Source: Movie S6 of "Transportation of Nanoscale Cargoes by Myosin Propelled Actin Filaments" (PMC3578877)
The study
The authors use the in vitro motility assay, with purified proteins and no cells. Heavy meromyosin (HMM, a motor fragment of rabbit fast muscle myosin II) is adsorbed to a silanized cover glass, and rabbit muscle actin filaments lie on it in solution with ATP. They test how cargoes of different sizes and attachment modes affect filament motility.

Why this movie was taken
It belongs to the liposome cargo experiments. Biotinylated liposomes (about 100 nm average diameter) filled with the green dye calcein are linked by streptavidin to biotinylated actin labelled with rhodamine-type phalloidin. Single fluorescence view, shown in grey: first the FITC filter set (liposomes), then, from about the middle, the TRITC filter set (actin filaments). Some liposomes can stick to the surface non-specifically. 5 frames per second, real time; field about 20 × 25 µm. No clock or scale bar is seen in the frames; a coloured strip at the right edge is not explained.

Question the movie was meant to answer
How do the liposomes behave over time on the HMM surface, and what do the actin filaments in the same field look like?

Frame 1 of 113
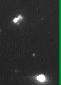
The system is a stripped-down actomyosin motor. HMM molecules, each with two myosin heads, are fixed to the glass, where they hydrolyse ATP, bind actin briefly and push it along. Actin filaments are polar, so the heads drive each one forward with its pointed end leading; in standard assays of this kind, fast muscle HMM moves filaments at several micrometres per second. Here some filaments may carry a load: streptavidin bridges biotin on the actin to biotin on calcein-filled liposomes. The test is whether the motors can haul these soft vesicles, or whether liposomes that touch the surface stay stuck or act as brakes.

At this moment only the liposomes report, through their trapped calcein; filaments are invisible with this filter set. The liposomes are sparse and very uneven in brightness. One intense body is lobed over a few micrometres, so it is probably an aggregate, perhaps crosslinked by multivalent streptavidin. The other is a saturated, rounded body whose glare hides its true width; its brightness points to a cluster of vesicles (called an aggregate here) or to one unusually large liposome. The small isolated spot between them, and a few fainter ones, could be single liposomes or small groups. One frame cannot show which are riding on actin, stuck to the surface or drifting freely; a carried liposome should trace a smooth, directed path.

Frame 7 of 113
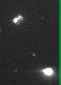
The bright liposome aggregate is being carried along: over 1.2 s it travels roughly 3 µm on a nearly straight diagonal path, about 2.5 µm/s, moving at every step without a stop or reversal. That steadiness fits one or more actin filaments pulled by HMM, with the aggregate attached through streptavidin, and it argues against Brownian motion, which would make a free body jitter and turn. Bulk flow could also give such a path and is not yet excluded; a curve or sudden turn would favour motors. The faint streak beside the aggregate is not aligned with its travel, so it cannot be read as the towing filament.

The lobed aggregate, the isolated spot and the fainter spots stay put, which rules out stage drift. They are probably adsorbed non-specifically to the surface, although attachment to stalled actin would look the same with this filter set. The amount of calcein alone therefore does not decide what moves: one of the brightest loads travels while dim ones are held.

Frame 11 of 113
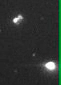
The HMM-driven actin still appears to be hauling the bright liposome aggregate, and its path is now bending. It covers about 2 µm in 0.8 s, close to its earlier speed, with no stop or reversal, while its heading turns from diagonal toward the upper end of the field. It has not yet reached the level of the isolated liposome spot, which stays fixed. A gentle turn at nearly constant speed favours motor transport over uniform bulk flow: the leading tip of a gliding filament bends thermally before the next heads capture it, and the rest, with its cargo, follows. Steering by several attached filaments is also possible, and the actin itself remains unseen.

The steady pace suggests that viscous drag on this load does not stall the motors. The faint streak keeps one orientation as the heading turns, so it is probably camera smear, not a filament or membrane tether. The lobed aggregate and small spots remain held.

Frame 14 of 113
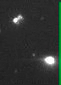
The actin still appears to be hauling the bright liposome aggregate at the same pace. It advances about 1.7 µm in 0.6 s, near 2.8 µm/s, in three similar steps with no pause. Its heading is now almost straight toward the upper end of the field, and the last step leans slightly to the side of the isolated spot, so the bend probably continues as the filament tip finds new HMM heads.

The steady speed makes physical sense: even if the body were as wide as its glare suggests, viscous drag at this speed would be roughly a tenth of a piconewton, allowing for the nearby glass, whereas a single myosin head can develop piconewtons. Binding to the surface would be the greater threat, and no such snag is seen. No fragment is shed, so the load holds together while moving.

The other liposomes remain held, and the aggregate is approaching the level of the isolated spot.

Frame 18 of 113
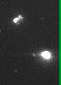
The actin-borne liposome aggregate keeps travelling and turns more sharply, covering about 1.9 µm in 0.8 s. Its first two steps are the shortest, near 2 µm/s, and the next two run near 3 µm/s. It never stops, so any extra friction was brief, perhaps a transient surface contact or a moment of uneven motor pull; position error in so saturated a body could also account for part of it.

The heading swings from almost straight toward the upper end of the field to a diagonal aimed partly toward the isolated spot, turning the same way as before. A bend this tight, within about 2 µm, is hard to explain by bulk flow. It is sharper than typical thermal wandering of a gliding filament tip, though possible, so a second attached filament or off-centre drag from the load may be helping to steer. The aggregate is now level with the isolated liposome spot, micrometres away from it; that spot and the lobed aggregate remain held.

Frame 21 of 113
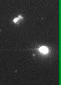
The motors keep the bright liposome aggregate moving without a pause. It advances about 1.7 µm in 0.6 s, picking up from about 2.2 to 3.2 µm/s after the first step, so the slower steps noted earlier did not develop into a snag. In unloaded gliding, speed is limited mainly by how fast each myosin head lets go of actin, through ADP release and ATP binding, rather than by force. The pace under this cargo could mean that the heads are still working close to that regime, but no bare filament is visible for comparison.

The sharp turn has ended: the heading swings partway back toward the upper end of the field and then holds, as if the leading filament has been recaptured by HMM along a straighter track. The aggregate has now moved beyond the level of the isolated liposome spot, passing over 3 µm from it. The spot does not shift and the streak no longer lines up with it, so no tether joins them. The lobed aggregate also stays held.

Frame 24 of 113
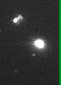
The actin-borne liposome aggregate speeds up: it covers about 2.4 µm in 0.6 s, near 4 µm/s, against roughly 2.8 µm/s before. The gain is uneven, with a shorter middle step near 3.3 µm/s between two longer ones, but even that one is no slower than the earlier pace. So the earlier pace was probably not the heads' limit. Something was probably holding the complex back, such as a brief surface contact, a second filament pulling askew, or HMM heads slow to detach; a local difference in HMM density or activity is also possible.

The heading wavers again. It swings out to a diagonal on the first step, then back to point more directly toward the upper end of the field. Such alternation fits a filament tip wandering thermally between HMM heads better than steady one-sided steering by an off-centre load. The isolated spot and the lobed aggregate remain held.

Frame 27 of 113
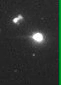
The motors keep hauling the bright liposome aggregate without a stop and hold most of their faster pace. The aggregate covers about 2.1 µm in 0.6 s, near 3.7 µm/s, in three steps that are similar within position error and show no slowing. The quick spell has therefore lasted over 1 s, which fits relief from some resistance, or a stretch of denser or more active HMM, better than a single momentary tug. The heading leans diagonally in the first step, then settles almost straight toward the upper end of the field, so the path still wanders gently.

By now the aggregate has travelled roughly 15 µm in one unbroken run. Muscle HMM is not processive: each head holds actin only briefly, so such a run probably needs many heads taking turns along one or more filaments. The streptavidin–biotin links have evidently held throughout. The isolated spot falls behind, unmoved, and the lobed aggregate stays held. The filaments remain unseen.

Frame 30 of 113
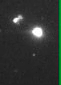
The motors slow down and then recover while hauling the large liposome aggregate, which never stops. Its first two steps run near 2 µm/s, among the slowest so far, and the third near 4 µm/s, so the average of about 2.6 µm/s hides an uneven run. Viscous drag should change little over such a short path, so the slowing probably reflects a passing resistance: a weak contact between liposomes and the surface, an attached filament pulling askew, or HMM heads slow to release actin. Its loss would then let the active heads speed the complex up. A single fast step is weak evidence, since a skipped camera frame would also double it.

The heading is almost straight toward the upper end of the field, leaning slightly toward the side of the lobed aggregate in the last step, within normal filament wandering. The lobed aggregate and the isolated spot stay held, and the load sheds no visible liposomes.

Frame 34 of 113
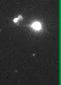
The motors' brisk spell lasts one more step, then the actin-borne liposome aggregate settles into slower travel. The first step runs near 3.5 µm/s and the next three near 2 µm/s. That second fast step makes a skipped camera frame less likely to explain the recovery in the last note. The complex again slows without stopping, and three similar slow steps suggest a resistance lasting at least about 0.6 s rather than a momentary snag. It could be a weak rolling or sliding contact between liposomes and the surface, a second filament pulling askew, or a patch of HMM heads that release actin slowly; the calcein signal cannot separate these.

The heading stays mostly toward the upper end of the field, but its lean toward the side of the lobed aggregate grows step by step, so the leading filament is probably curving that way. The two liposome masses remain micrometres apart, and the lobed one and the isolated spot stay held.

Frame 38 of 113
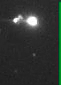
The motors bring the liposome aggregate almost to a snag, then pull it clear and turn it toward the held, lobed aggregate. Its first step runs near 1.3 µm/s, the slowest yet; the next is close to 3.7 µm/s and the last two near 3 µm/s, without a full stop. The slow spell thus ends abruptly, as if a weak surface contact or a poorly aligned filament gave way. Uneven camera timing could exaggerate the slow-then-fast pair, but not the two brisk steps after it.

The heading swings from mostly toward the upper end of the field to mostly sideways, so the leading filament probably keeps curving the same way. The gap between the two liposome masses roughly halves, to just over 1 µm, although they do not visibly touch. The faint line between them need not be a tether, since it also appears beyond the lobed aggregate and is probably smear. The lobed aggregate and isolated spot remain held.

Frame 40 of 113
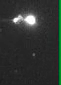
The motors slow again as the actin-borne liposome aggregate nears the held, lobed one. Its two steps run near 1.6 µm/s, clearly below the pace just before, so the abrupt release in the last note did not restore lasting free travel. Two similar slow steps point to a resistance that persists for at least 0.4 s, while active HMM heads still push the complex forward.

The glare of the two bodies nearly meets, but this overstates how close they are, so contact or actin caught between them is possible and unproven; earlier slow spells occurred far from the lobed mass. It is not pushed or turned, which fits firm attachment to the surface. The front taper lies along the smear and shows no tether. The isolated spot stays held.

The moving aggregate has also grown steadily brighter: its saturated area is about 1.5 times that at the start, while the isolated spot has not brightened. Calcein quenches itself when concentrated and brightens on release or dilution (PMC10958368), so slow bleaching or leakage of a tightly packed load could do this; movement into better focus or stronger light is equally possible.

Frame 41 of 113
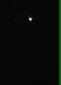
The liposomes have probably not changed; the detection has. In one step the lobed aggregate, the isolated spot, the fainter spots and the background all go dark together. Calcein leaking from ruptured vesicles would not empty separate liposomes at once, so lower exposure or gain, or a filter change under way, is the likely cause. No filaments appear, so this frame does not yet show the actin.

Without the glare, the moving aggregate shrinks to a compact core about 0.7 µm across, no wider than the small isolated spot looked earlier, and its taper vanishes, as expected if that was smear. Its size is therefore at the limit of resolution: the micrometre-wide body was mostly glare, and drag on it is smaller still. It must nevertheless hold far more calcein than the lobed aggregate, whose saturated lobe disappears, so it is probably a tight cluster of vesicles or one liposome well above 100 nm. The core also lies over 2 µm from where the lobed aggregate ends, so contact during the last slow spell is unlikely.

The core lies within about 0.3 µm of the previous centre, too uncertain to show whether the motors have stalled, especially if recording was interrupted.

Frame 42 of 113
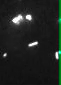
The actin now becomes visible: rhodamine-type phalloidin, seen through the TRITC filters, shows short, rod-like filaments on the HMM surface, one about 3 µm long, one just over 1 µm and one cut by the field edge. The darkness in the last frame was therefore probably the filter change itself. A single frame cannot show whether these filaments are gliding, or whether they carry small liposomes.

The lobed aggregate and the travelling one both give strong signal, so actin is probably attached to each. Bleed-through from their concentrated calcein could contribute, however. If actin holds the lobed mass, it may be bundled or caught there rather than only stuck through its liposomes. The travelling complex shows no long tail, so its towing filaments are probably short or hidden in the glow.

It lies about 0.7 µm from its last position, still apart from the lobed mass, which hints at continued transport; the filter change leaves timing and registration uncertain.

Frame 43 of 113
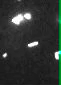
The motors are still transporting the large liposome complex, now in the actin view. It moves about 0.5 µm in 0.2 s, near 2.5 µm/s, while the neighbouring filaments and the lobed mass stay in place, so drift or a registration shift cannot account for this step. Transport has therefore outlasted the filter change, and the slow spell before it did not become a stall.

The three separate actin rods do not glide detectably, although at the complex's pace each should have shifted by about 0.5 µm. They may be held by HMM heads that no longer release actin with ATP, or by liposomes stuck to the surface; one interval cannot show whether this is a pause.

The complex heads partly toward the lobed mass and partly toward the upper end of the field. The gap narrows to a few tenths of a micrometre, but all objects and the background brighten together, so detection exaggerates the closing and contact is unproven. That brightening is not evidence of more actin binding.

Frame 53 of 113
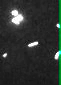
The motors carry the liposome complex around the held, lobed mass without stalling. It covers about 4 µm in 2 s, first near 1.3 µm/s, then mostly between 2 and 3 µm/s. Their images merge, so contact is possible, but the complex comes out beyond the far side with a notch between them. Any link was therefore weak or slipping, not a firm capture. The path arcs around the mass, perhaps because the obstacle deflects the leading filament, although the earlier curve already pointed this way. The lobed mass does not shift.

A short actin filament glides in at the field edge at roughly 2.5 to 3 µm/s, no more than slightly faster than the complex, so the load appears to cost little speed. Whether that filament is itself unloaded cannot be seen.

The two whole rods stay put for all 2 s. Because ATP clearly supports gliding nearby, they are probably held locally by non-releasing HMM heads or stuck liposomes. The edge filament tilts and curves without gliding away, as if partly pinned.

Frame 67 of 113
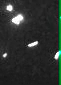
The motors pull the liposome complex cleanly away from the lobed mass, then lose it to its first full stop. It leaves at about 2.5 to 3 µm/s and a dark gap opens, so nothing strong joined the two. The path then bends back, the opposite way to the earlier arc, and slows to about 1.5 µm/s for 0.8 s. It then stops abruptly and shifts less than 0.1 µm in the last 0.8 s. A tight turn ending in a halt fits an actin tip or a liposome snagging while HMM heads still push; opposing pulls by several attached filaments could do the same.

ATP depletion is unlikely, because the short filament keeps gliding while the complex stands still. It makes a U-turn about 1 to 2 µm across, slowing to about 1.2 µm/s, then leaves near 2.5 µm/s. Few heads guide so short a filament, so it can probably pivot easily. The two rods stay held; the edge filament flexes without leaving.

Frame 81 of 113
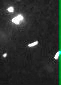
The liposome complex remains fully halted, apart from one short lurch. It stays in place for about 1.4 s, shifts roughly 0.4 to 0.5 µm toward the lobed mass within the next 0.4 s, then hardly moves for the last second. This stick–slip behaviour suggests that HMM heads still pull on its actin while a snagged liposome, a non-releasing head or an opposing filament holds it; partial slippage of that hold would allow the jump. A loosened tether giving way to thermal motion is also possible. After the lurch, a small point shows on the side away from the mass, perhaps a trailing actin end still gripped behind. A dark gap remains, so contact does not explain the halt.

Two new small bodies reach the surface as the lurch ends. A short rod-like filament sharpens near the edge filament for about half a second, then blurs and drifts off; another body sharpens against the far flank of the lobed mass for a moment and fades. Both look like short actin diffusing down from solution without being held. The rods and the lobed mass stay held, and the edge filament only flexes. With the gliding filament gone, no free filament now confirms motor activity.

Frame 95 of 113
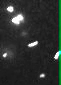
A short actin filament, possibly with liposomes attached, lingers over the lower part of the HMM surface after wandering in from the side. It sharpens on arrival, moves about 2.5 µm in 0.4 s (near 6 µm/s, faster than the gliding seen here), then stays within about 0.8 µm for a second while its long axis swings round, before moving about 1.5 µm in the last 0.4 s. The fast approach fits diffusion just above the glass; the slower swivelling fits weak capture by one or a few heads. The final move could be the start of gliding or another slip, so it does not yet prove motor activity.

Another small body comes into focus beside the lobed mass several times, sharpest near the start, and blurs away each time. These repeated encounters fail to make a lasting bond.

The liposome complex remains halted, shifting no more than about 0.2 µm overall, with no further lurch; its small point varies. The rods and lobed mass stay held, and the edge filament only flexes.

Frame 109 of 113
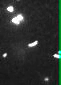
The HMM surface fails to keep the short actin filament noted earlier. It soon shifts about 2.5 µm and blurs, and a similar body then sharpens and blurs repeatedly near the lower edge. That fits diffusion into and out of the focal plane, so its "capture" was at most a passing contact, and its last move was probably not gliding. Two other bodies sharpen only briefly, one below the lobed mass and one beside the small rod, before fading. Filaments this short reach few heads, and fast myosin heads hold actin only briefly when ATP is present, so weak encounters easily fail.

The edge filament bends more strongly: its visible end swings round while a second bright point remains where it crossed the edge. It may be buckling as heads push against a pinned site, though thermal bending or another filament is possible. The longer rod also curves slightly but stays held.

The liposome complex remains halted for all 2.8 s, without another lurch, so its hold is now lasting. The lobed mass is also unmoved.

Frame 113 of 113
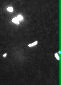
The liposome complex ends the movie still halted, shifting by only about 0.1 µm over these 0.8 s. The small point on its far side comes and goes, as expected for a short free actin end or a loosely tethered liposome fluctuating. HMM evidently can haul this calcein-rich load for many micrometres, but one lasting hold, now about 7 s since its lurch, stops it. Adhesion to the surface, non-releasing heads or opposing filaments remain possible causes, and with no free filament gliding, a late loss of motor activity, perhaps through light damage, cannot be excluded.

The edge filament keeps its orientation for 0.4 s, then swings steeply in two steps without leaving, while the second bright point stays put. This swivelling fits a pinned filament moved by heat or by a few heads; it does not prove active pushing. The body near the lower edge sharpens, blurs and vanishes, so it is never stably captured. The rods and lobed mass stay held.

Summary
HMM heads on the glass use ATP to push actin, and streptavidin–biotin links let actin carry liposomes. From 0 to 8 s, the calcein view shows one very bright liposome aggregate moving roughly 20 µm along a wandering path, mostly at 2–4 µm/s with several slow spells, while a lobed mass and small spots stay fixed. This is best explained by actin-driven transport. Its micrometre-wide look is mostly glare: at low exposure its core is about 0.7 µm, the limit of resolution. At 8.2 s the view switches to labelled actin: the moving complex and the lobed mass both give strong signal, although calcein bleed-through may contribute. The complex rounds the lobed mass by 10.4 s, separates from it, stops at about 12.4 s, lurches at about 14.6–15 s, then stays halted until 22.4 s. One short filament glides through and makes a U-turn. Two actin rods stay held and an edge filament only flexes. The motors can therefore haul a calcein-rich load, but one lasting hold stops it.

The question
Partly answered. In the liposome view (frames 1–40), one aggregate is carried smoothly while the other liposomes stay put. In the actin view (frames 42–113), the filaments are sparse, short and mostly held; one glides (frames 48–67). The fixed lobed mass aligns the two views: no actin appears where the isolated spot and fainter spots lay, so they were probably stuck directly to the surface, and the rods lie where no stationary calcein was detected (compare frames 38 and 53). The moving aggregate did cross one end of the longer rod's site near 4.8 s without slowing, so a held filament there, if already present, was no barrier. The towing filament is never resolved, the views are not simultaneous, and single 100 nm liposomes cannot be identified, so their typical behaviour remains open.

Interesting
1. The transported complex changes speed, stops, lurches and stops again. HMM heads may be pulling against a snagged liposome, a non-releasing head or an opposing filament. Bright liposomes in the same paper's Movie S5 also move in fits and starts, some resting for long spells before moving on, and a trace of slow-releasing myosin makes bare actin pause and restart (PMC5524339), so cargo is not needed for such pauses. I am confident of the halt but not of its cause. Simultaneous two-view imaging, surface blocking and removal of inactive HMM could separate these.

2. The rods stay held without detectable liposomes while other actin moves. In Movie S2, where streptavidin-coated actin carries no liposomes, short rods also stay fixed while neighbours glide, so stuck cargo is not required. Non-releasing heads, known obstacles to sliding (PMC6494787), or streptavidin binding to the surface would suffice; my confidence is moderate, since dim or empty liposomes would be missed here. Tests are actin without biotin, and HMM cleared of inactive heads.

3. Small bodies repeatedly sharpen near the surface, then blur away. They may be short filaments that reach too few heads: filaments meeting too few HMM diffuse off the surface (PMC4995457). Drifting liposomes are also possible; my confidence is low. Varying HMM density, filament length and methylcellulose, with simultaneous calcein imaging, would test this.

